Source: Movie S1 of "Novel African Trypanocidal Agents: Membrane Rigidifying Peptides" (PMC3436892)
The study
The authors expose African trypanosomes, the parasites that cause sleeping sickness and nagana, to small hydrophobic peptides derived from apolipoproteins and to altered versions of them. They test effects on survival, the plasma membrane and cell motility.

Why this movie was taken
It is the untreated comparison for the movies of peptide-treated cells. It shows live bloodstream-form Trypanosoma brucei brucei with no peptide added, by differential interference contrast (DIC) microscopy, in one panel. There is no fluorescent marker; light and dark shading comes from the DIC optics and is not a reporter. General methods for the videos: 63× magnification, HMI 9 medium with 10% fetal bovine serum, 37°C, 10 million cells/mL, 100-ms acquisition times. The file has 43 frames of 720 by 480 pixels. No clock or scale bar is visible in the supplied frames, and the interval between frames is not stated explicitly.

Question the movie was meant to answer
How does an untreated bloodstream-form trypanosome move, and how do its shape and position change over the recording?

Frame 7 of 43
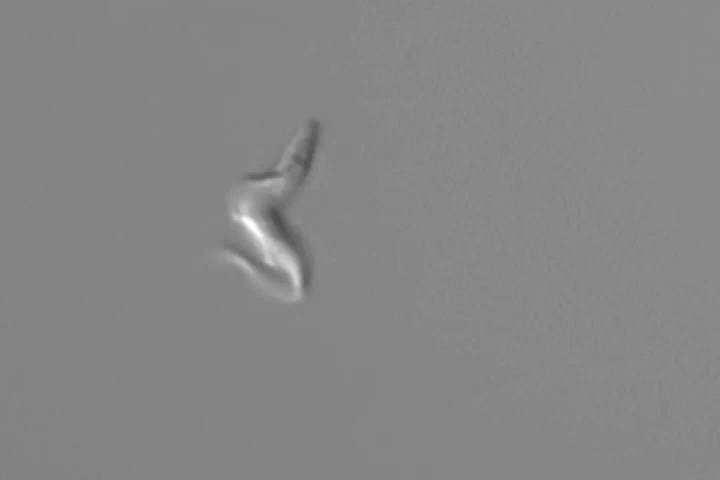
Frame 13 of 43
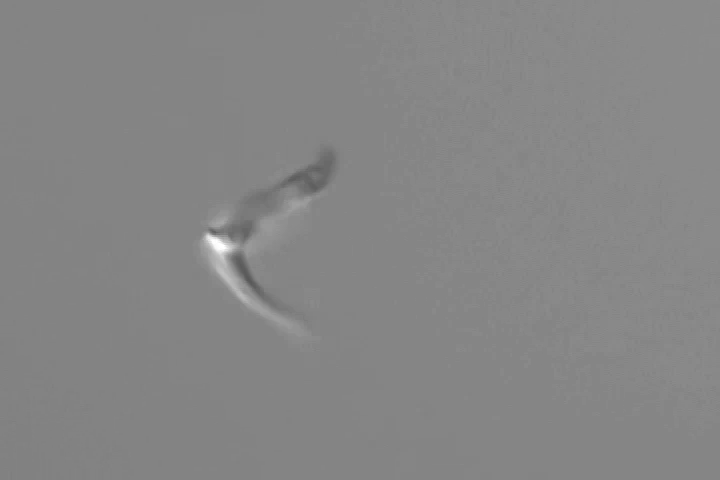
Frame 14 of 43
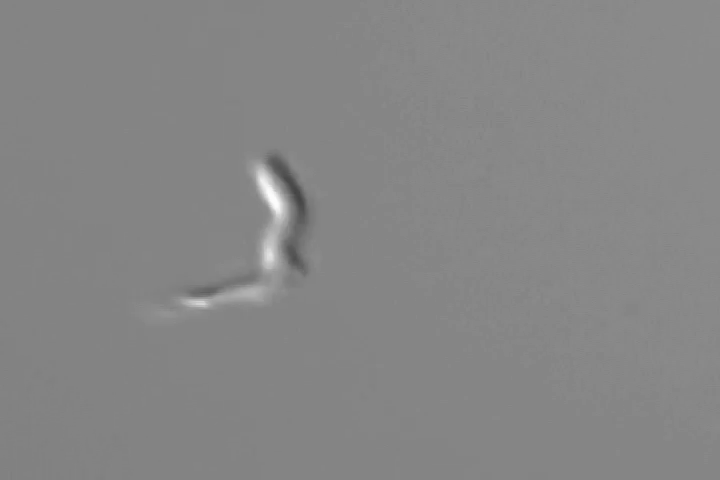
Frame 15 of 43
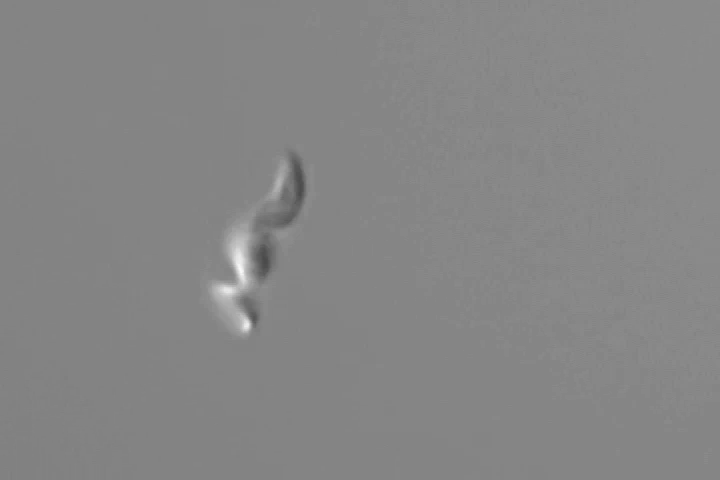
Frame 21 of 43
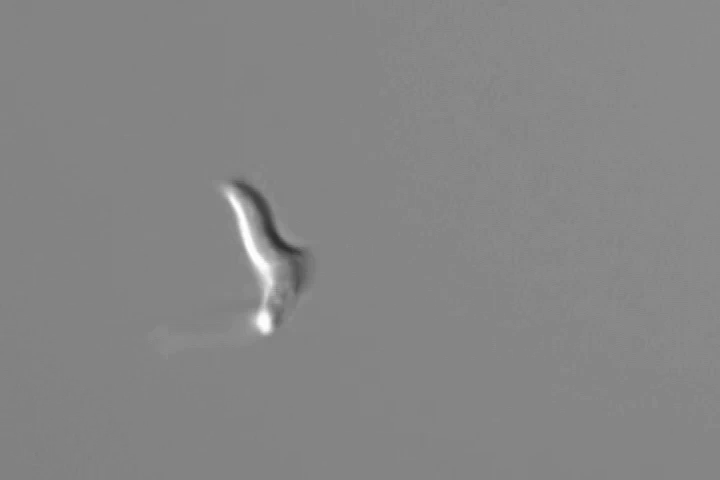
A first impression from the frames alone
The cell may swim forward at a nearly constant rate throughout; the apparent wriggling in place may be drift cancelling it. Seen: in frames 2-7 the cell advances thin end first by about a fortieth of a body length per frame. Later it hardly crosses the field, but objects at different times, places and focus all move toward its presumed posterior by about a thirtieth of a body length per frame. Inference: the early visible advance and the later drift-corrected advance are similar, so one persistent swimming rate could explain both phases without a switch from running to tumbling. The drift could be bulk flow, stage drift, or an operator moving the stage to follow the cell. Manual following would also account for the rigid jumps at frames 1-2 and 24-27. This would change the baseline: raw displacement would understate motility in this control and could bias comparison with peptide-treated cells.

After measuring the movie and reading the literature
Moving view hides a trypanosome's forward swimming
In one movie of one untreated parasite, the cell seems to wriggle on the spot only because the view or medium moves against it; measured against debris it keeps advancing flagellum-first, about 10 pixels per frame, though whether the rate is constant cannot be told.

Two tests the claim needs could not be run. There are no markers in frames 1-15, so the reader's match between the early advance and later motion is untested. There are no beads at the cell's depth, and the debris does not agree on one drift speed: in frames 34-40 a small particle moves 10.0 px per frame and the blurred object 6.4. The material is one untreated cell, one movie and four pieces of debris.

Within those limits the main idea holds. This bloodstream trypanosome seems to wriggle in place after the opening frames, yet all four debris objects move toward its posterior. The best test is an event the first reader missed. A blurred object moves steadily up at 9.1 px per frame in frames 27-36, slows, and stops by frames 40-43. If the cell were tumbling on the spot, the end of this motion should change nothing. Instead its raw downward speed rises from 0.6 to 8.4 px per frame, and four of four ways of locating the cell rise, although the front edge does so weakly. Relative to debris, the centroid advances about 10-12 px per frame in all three periods with a marker.

A constant rate is not shown. Six-frame speeds range from 7 to 16 px per frame, but shape changes add so much scatter that a constant-velocity simulation is as variable in 26-39% of runs. The late figures depend on how position is defined, and the cell turns in the last frames.

The cause is inferred. In Movie S2 two particles shift together by 99 and 100 px along one axis, in episodes after complete rest; the cell crosses the field while they rest and stays centred while they shift. Movie S3 has repeated abrupt shifts. This favours an operator moving the stage. S1's drift is smoother and unequal among particles, so flow remains possible there. S4 was not testable. Frames 24-26 of S1 are combed and partly doubled, so that jump cannot be measured safely.

The paper offers the movie as one example scored 'normal'. None of its three figures shows tracks, and Fig. 2d plots percentages of visually classified cells, so the feared bias concerns later users of the videos rather than, evidently, the published result. Persistent swimmers are already described, at 26% in this medium (PMC3499580). What remains is a caution about a moving view, with ordinary biology beneath it.

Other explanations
1. Bulk flow, settling or depth-dependent drift: fits smooth deceleration and the faster second particle; less suited to strict y alignment of the blob and to episodic rigid shifts in S2. About 25% for S1. It would still hide swimming if the cell feels similar flow.
2. The cell's own flow pulls objects ahead toward it: predicts faster motion on approach; the blob held 9 px/frame from about 230 px away and stopped at closest range. About 4%. It could explain part of the second particle's extra speed; not tested.
3. Genuine run then tumbling in place: opposed in frames 16-23 and 27-43 by advance relative to debris; not excluded in frames 7-15, which have no marker. About 6% for the whole.
4. Codec or splice artefact: real for frames 24-26; the blob is tracked at NCC about 0.97 while moving, so it does not explain the drift. Partial codec freezing of the blob in 40-43 is not fully excluded.
5. Blob is a swimming or sinking cell: constant shape, other objects move the same way. Under 5%.

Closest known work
PMC3499580 (opened, passages), nearest: cultured bloodstream T. brucei; 26+-4% swim persistently (at least 150 um) in HMI-9, the rest are interrupted by tumbling; population mean 5.7 um/s. Same: organism, medium and the persistent/tumbling question. Differs: calibrated populations over 30 s; ours is one uncalibrated cell. What is left as new: only the caution that this published movie has a moving view; no new biology.
PMC3358310 (opened, passages): 3D holography; running, tumbling and switching cells with a dip near 5 um/s at 37 C. Differs by calibrated 3D tracks.
PMC4752354 (opened, passages): classes by whether cells leave a 25-um circle; a moving view would mislead such a test.
PMC3116898 (abstract only): straighter trypanosomes are more directional.
None of the passages read discusses this movie.

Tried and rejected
View_frames gain saturated; replaced by background-subtracted renderings. Median background left a ghost near (228,279); a polynomial background was used for later cell and blob tracking. The first blob template hit its search edge after frame 38 (false plateau at 355); a smaller template and wider search replaced it. S2 ring tracking before frame 11 and after 27 was unreliable; only 13-26 used. S3 cross-correlation is unreliable for large steps (r 0.15-0.3). I first took the two-fold spread of window speeds as evidence against constancy; the noise simulation withdrew that. Assuming all debris moves rigidly in S1 was also rejected (10.0 against 6.4 px/frame). Normal and hyperactive speeds were not compared: interval unknown, one cell each.

